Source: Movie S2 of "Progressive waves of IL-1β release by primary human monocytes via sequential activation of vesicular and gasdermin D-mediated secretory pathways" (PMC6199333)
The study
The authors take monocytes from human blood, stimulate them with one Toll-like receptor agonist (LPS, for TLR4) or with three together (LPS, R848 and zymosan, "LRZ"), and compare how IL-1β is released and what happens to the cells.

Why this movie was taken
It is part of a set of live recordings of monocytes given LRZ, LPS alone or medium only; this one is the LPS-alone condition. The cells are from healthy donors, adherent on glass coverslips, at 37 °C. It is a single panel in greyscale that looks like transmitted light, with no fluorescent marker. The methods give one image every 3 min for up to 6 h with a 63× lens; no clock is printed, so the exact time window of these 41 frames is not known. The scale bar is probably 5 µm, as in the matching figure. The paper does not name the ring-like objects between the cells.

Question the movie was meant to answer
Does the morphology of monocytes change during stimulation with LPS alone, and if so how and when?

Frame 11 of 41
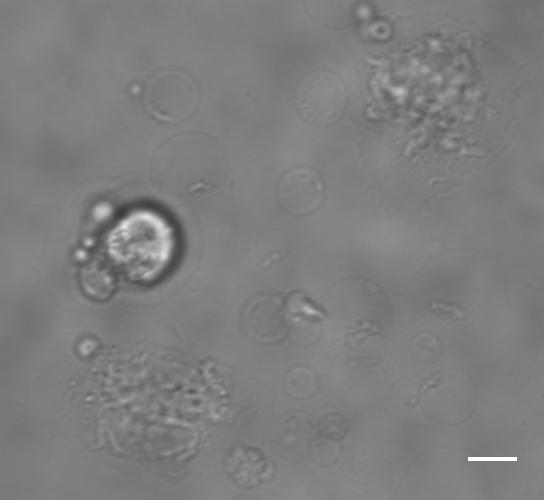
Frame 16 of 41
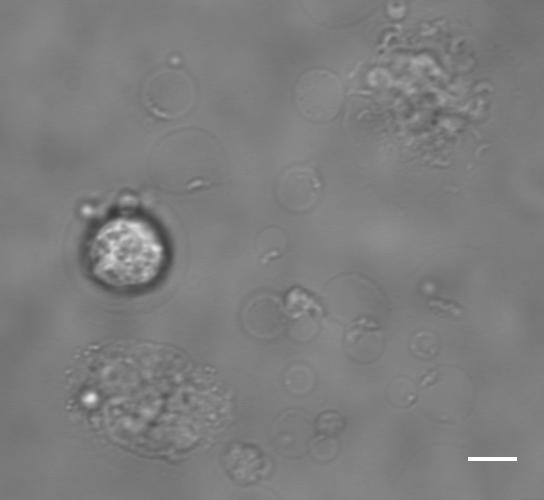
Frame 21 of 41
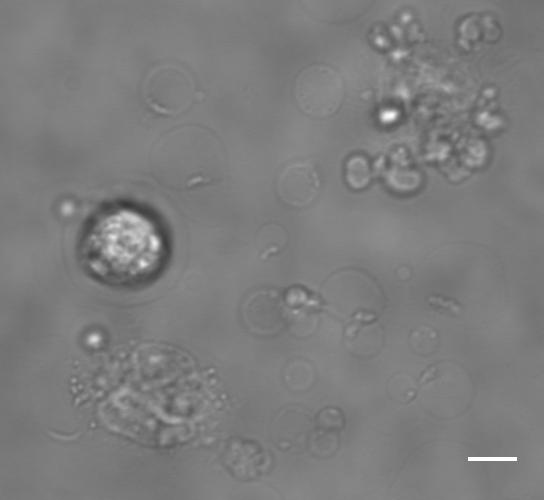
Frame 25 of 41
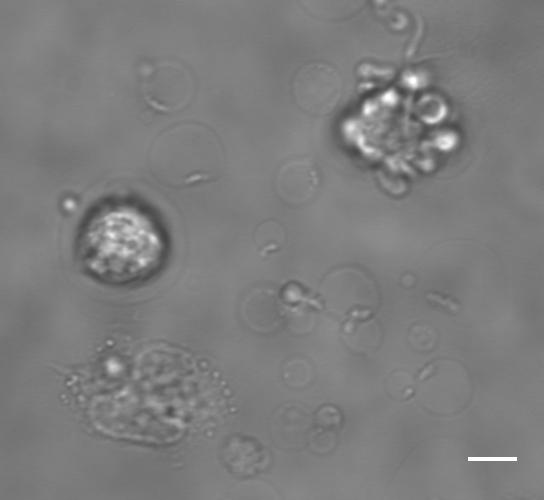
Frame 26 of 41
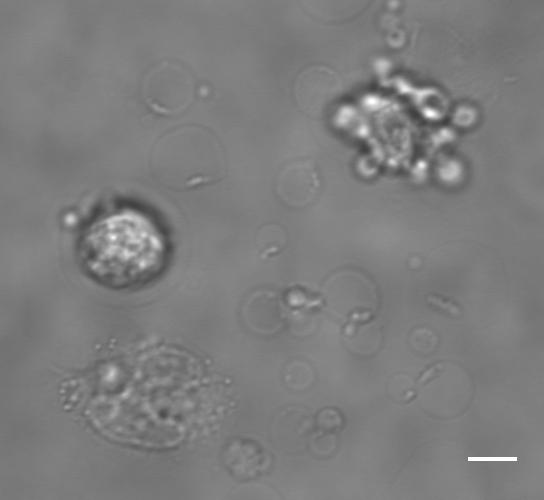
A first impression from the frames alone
Some pale rings appear or become visible during the movie, next to small rod-like bodies, as if thin spheres balloon out of them. Seen: not all rings are present from the start. Around frames 11-17 additional faint rings become recognisable beside rod-like bodies. From about frames 33-35 a larger ring, roughly 8-9 µm if the bar is 5 µm, surrounds or touches a rod that earlier seemed to have none, and it persists to frame 41. By then most rods have a ring against them. Established: activated or dying platelets can inflate into thin-walled balloons with a dense remnant at one side, and platelets carry TLR4. Inference: the rings may be ballooning platelets left from the blood preparation, a lytic-looking process outside the monocytes. This qualifies my early note that the rings predate the recording. A slow focus change could instead reveal pre-existing thin objects, most plausibly near frames 30-35, but the earlier rings stay visible before and after the new ones appear.

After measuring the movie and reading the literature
Some pale rings sharpen but do not grow
Four of eleven pale rings between the monocytes become clearer during the movie, but ten of the eleven keep nearly the same size, so they do not inflate out of the rods; they may be leftover platelets changing shape or coming into focus, which this unlabelled movie cannot settle.

The first reader saw rings appear beside rods in an LPS-treated monocyte culture and thought of thin spheres ballooning out of them. I traced eleven rings. Four became clearer (large right-hand, middle, lower-right, upper-left); seven stayed within 12% of their starting contrast. Only one, the middle ring, grew, by 17%, while part of its edge drew in; the other ten changed by -7% to +1%. One comparable object in the LRZ movie also sharpened without growing. So rings do become recognisable, but growth is not what makes them so.

The large ring of frames 33-35 is the best example. It is not detectable in frames 1-5, shows by eye as a broken arc near its final place in frames 4-9, and is clearly measurable by 18-21. Artificial small rings fainter than the late ring were recovered from frames 1-9, but no real one was found. A still fainter or very early expansion is not excluded.

Two checks went against a livelier account. I had thought that outlines round up, but perfect artificial circles at the same low contrast look equally uneven, so rounding is unproven for the large and lower-right rings and only hinted at in the other two; three steady rings became less round. There is also a real focus shift near frame 31, just when the large ring jumps. Against focus as the whole story, seven neighbours stay steady, the middle ring sharpens by frame 20, and one of two measured rods moves about 9 px in each axis onto its ring's rim. The matched-focus comparison favours a real change, but the match was only 0.79-0.85. I leave focus alone at about one in three.

What the objects are is inference. The authors plated whole mononuclear cells on glass for 30 min and washed them, so spread platelets are expected; the rod and pale body fit in size and form. No label, z-stack or no-LPS field with such objects exists: the untreated movie and the LPS-then-RZ movie have none in 16 viewed frames each. LPS, TLR4 and lysis are therefore untested.

The paper does not mention the objects in the text, legends or figures examined. The nearest known form is the rounded, capped platelet on collagen, said not to form on fibrinogen. Only the setting would be new. CD41 and annexin V with z-stacks, with and without LPS, would decide.

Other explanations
1) Focus or height only, over unchanging thin objects: 0.35 (raised). For: 10 of 11 sizes steady; focus shift at about frame 31 coincides with the large ring's jump (1.5-1.6 to 2.3-2.8); the sharpening four are mostly the largest and faintest, which may be the most focus-sensitive; rounding not proven. Against: 7 of 11 rings steady; middle ring sharpened by frame 20, before the shift; one rod moved relative to neighbours; large ring 2.9-3.3 in frames 38-41 against 0.7-1.3 in the best early focus matches (mean correlation only 0.79-0.85).
2) Inflation out of rods: 0.1. For: middle ring +17%; large ring undetected in frames 1-5, so a faint or fast early expansion is not excluded. Against: 10 of 11 rings and the S1 object do not grow; injection control.
3) Erythrocyte ghosts: 0.1, likelier for rings without a rod. Against: rod or cap at the rim, range of sizes.
4) Monocyte vesicles or remnants: 0.05-0.1. Against: most outlines exist before the upper cell blebs (about frame 20). A small bead at the large ring's rim from about frame 29 does arrive from elsewhere.
5) Jitter or compression: jitter up to about 16 px was registered out; no exact duplicate frames. Not the cause.

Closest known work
Nearest: PMC7062866 (opened by keyword), review: platelets on collagen or CRP, not fibrinogen, spread and become rounded, balloon-like, most with one dense cap. Same: pale round body with dense part. Differs: identified platelets, defined agonists; our objects are unlabelled and not shown to change from flat to round.
PMC5459805 (opened by keyword): ballooning and procoagulant spreading on collagen, and on fibrinogen with added agonists, at about 1 h. Differs: labelled, synchronised in aggregates.
PMC6012506 (opened by keyword): role of water entry in spreading and swelling; same class.
PMC9505944 (abstract opening only): whether LPS activates platelets in vitro is controversial.
Left as new: only the setting, similar-looking bystander objects in LPS and LRZ monocyte cultures on glass hours after plating.

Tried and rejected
My earlier claim that outlines demonstrably round up is withdrawn except as a weak hint: perfect circles at low contrast gave the same scatter. My earlier statement that the large ring was present from the start is narrowed to frames 4-9 by eye and 18-21 by clear measurement. A fixed full-circle score suggested absence before frame 33; averaging contradicts that. Rod angles of the lower-right rod were unstable and unused. S2 as a focus proxy was too noisy. Small lower-middle rings in S1 were too crowded to use. Searches returned no paper on such rings in monocyte movies, which is weak evidence of absence.

